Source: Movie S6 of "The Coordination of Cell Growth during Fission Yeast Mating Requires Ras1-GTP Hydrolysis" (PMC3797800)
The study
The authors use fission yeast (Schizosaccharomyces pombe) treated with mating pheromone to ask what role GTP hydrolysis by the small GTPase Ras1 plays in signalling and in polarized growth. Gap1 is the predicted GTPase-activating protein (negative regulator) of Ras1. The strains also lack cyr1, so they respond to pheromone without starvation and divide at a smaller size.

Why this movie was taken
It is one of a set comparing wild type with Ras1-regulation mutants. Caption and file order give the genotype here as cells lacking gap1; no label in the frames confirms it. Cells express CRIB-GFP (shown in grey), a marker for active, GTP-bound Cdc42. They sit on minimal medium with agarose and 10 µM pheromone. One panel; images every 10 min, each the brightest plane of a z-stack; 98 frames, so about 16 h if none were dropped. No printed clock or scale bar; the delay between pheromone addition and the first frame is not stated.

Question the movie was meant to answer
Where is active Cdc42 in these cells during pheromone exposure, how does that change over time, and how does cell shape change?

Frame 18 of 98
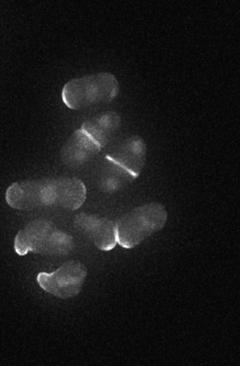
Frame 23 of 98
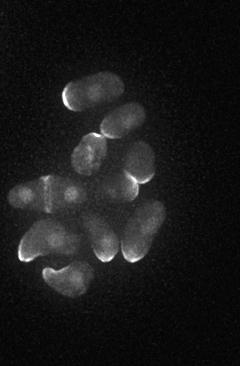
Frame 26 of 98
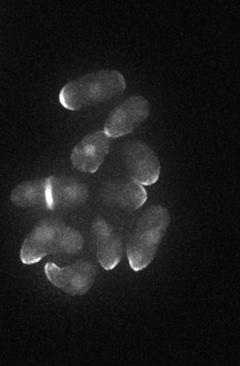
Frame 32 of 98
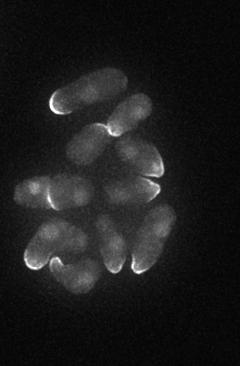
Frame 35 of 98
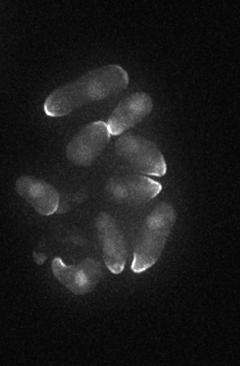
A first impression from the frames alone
The mating sister loses its contents soon after its tip reaches its sister's tip. Seen: the two sisters' active-Cdc42 tips come very close or touch in frames 28-32. By frame 34 the upper sister is a faint ghost. Known: cells that engage fusion wall digestion without a competent partner can lyse. Inference: persistent Ras1 signalling without Gap1 may let same-type sister contact trigger a one-sided or untimely fusion attempt. Against this, the touching upper pair stays in contact for hours without lysing, so contact alone is not enough. The notes discussed lysis with no partner but missed this apposition.

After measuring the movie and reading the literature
Touching sister lysed; projection-less neighbour lysed too
A yeast cell lacking Gap1 burst soon after its flank came up against its sister's tip, but only 1 of 8 cells with such close sister tips burst, and a just-dividing neighbour with no projection burst in the same interval, so tip contact is not supported as the cause.

The tests that would settle the cause, a fusion-machinery marker, a gap1 fus1 strain and z-stacks, cannot be run on these files. What follows is one event set against the cells around it.

A fission yeast cell without Gap1, bathed in mating pheromone, bends its growing end beside its sister and bursts. The burst is real. Between frames 33 and 34 its body falls from 70.6 to 26.8 and its tip from 102 to 32, while its sister, another neighbour and the background do not drop. A ghost and a round remnant stay and fade.

The approach is real, with a correction. The outlines close from about 10 to 5-6 pixels, and the dark line between them grows shallower, which fits contact. But the brightest active Cdc42 faces away; only the dying cell's flank meets the sister's tip.

The first reader missed a second death. The right-hand daughter of a septated cell just above empties in the same interval, 65.5 to 36.1. It has no projection, though it still abuts its own sister at the septum, so it is not contact-free. By eye, of 11 cells at frame 33, 1 of 8 in the four tip-apposed sister pairs lysed, against 1 of 3 others. These counts cannot show a difference, but they give contact no support: 3 of 4 apposed pairs survive.

Other movies show that mating-tip contact is not needed for lysis. In the two Ras1-mutant CRIB movies, 5 daughters of three septated cells and 2 daughters of one are lost without projections. In gap1 cells in bright field, several collapse before projecting. No lysis appears in two wild-type movies with few cells. Against my reading, most of these comparison losses are in dividing cells, which may die by another route than the long-divided upper sister.

The likeliest account, about 75%, is the paper's own: overactive Ras1 plus pheromone kills cells, about 80-85% of them at this dose. Figure 9 shows this field before and after, both cells missing and unremarked. The CRIB strains are all one mating type, so a proper partner is absent.

Where the wall fails is unknown. Fus1 made in dividing cells occasionally causes lysis after division, which might suit both deaths, but no Fus1 marker is present. The adjacent deaths may be chance or mechanical; frames cannot order them. By eye the figure's hour labels fit about 5 rather than 10 minutes per frame. Only the flank apposition and paired loss go beyond the paper, each seen once.

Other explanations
1. Contact-triggered one-sided fusion attempt (first reader), about 5-8%. For: 1 of 4 apposed pairs, loss about 5 frames after close approach, gap shallowing. Against: 3 of 4 apposed pairs survive, the Cdc42 maximum faces away, no clear transfer to the lower sister (77.3 to 81.3, then 87.2 at frame 36 and 75.3 at 37; a small passing rise of unknown meaning), and all CRIB strains are mat1-M (Table S3).
2. Partner-independent lysis through pheromone-induced fusion machinery, about 10%. For: Fus1 made in dividing cells occasionally causes lysis after division (PMC9671092), which could cover both dying cells. Against: no marker; untested.
3. Shared mechanical or osmotic event, or one rupture stressing the neighbour, about 8%. For: two adjacent cells lost in 1 of 97 intervals. Against: the other 9 of 11 cells are intact; frames cannot order the two deaths.
4. Focus, bleaching or splice artefact: excluded by stable neighbours and background.

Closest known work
Nearest: PMC3797800 (source, opened): same strain, movie and lysis. Left as new: only the undiscussed flank apposition and the same-interval loss of a neighbour, one event each. 
PMC9671092 (opened, passages): Fus1 without its disordered region causes lysis of mating pairs, and Fus1 made in dividing cells occasionally causes lysis after division; differs in genotype and in using true partners. 
PMC5409535 (opened, passages): scores dead cells that may come from deregulated fusion attempts; no gap1 sister-contact case in the passages. 
PMC6070293 (opened, passages): Ras1 activity spreads over the cortex without Gap1; no lysis passage returned. 
PMC13108886 (opened, passages): ras1.G17V prolongs Cdc42 activity; no contact lysis in the passages. 
PMC4199604 (abstract only): budding yeast wall dissolution by restricted enzyme diffusion at contact; other species, true partners.

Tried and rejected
Imaging artefact (rejected). Lasting transfer of contents to the sister (not seen; 77.3 before, 81.3-87.2 for three frames, 75.3 after). Threshold labelling of the gap merged the cells in nearly all frames and decided nothing; line profiles replaced it. Smaller loss-scan hits not treated as lysis. Exact lysis count in S2 not made because collapsed cells overlap. Calling the lysed neighbour "untouched" was dropped, since it abuts its sister at the septum.

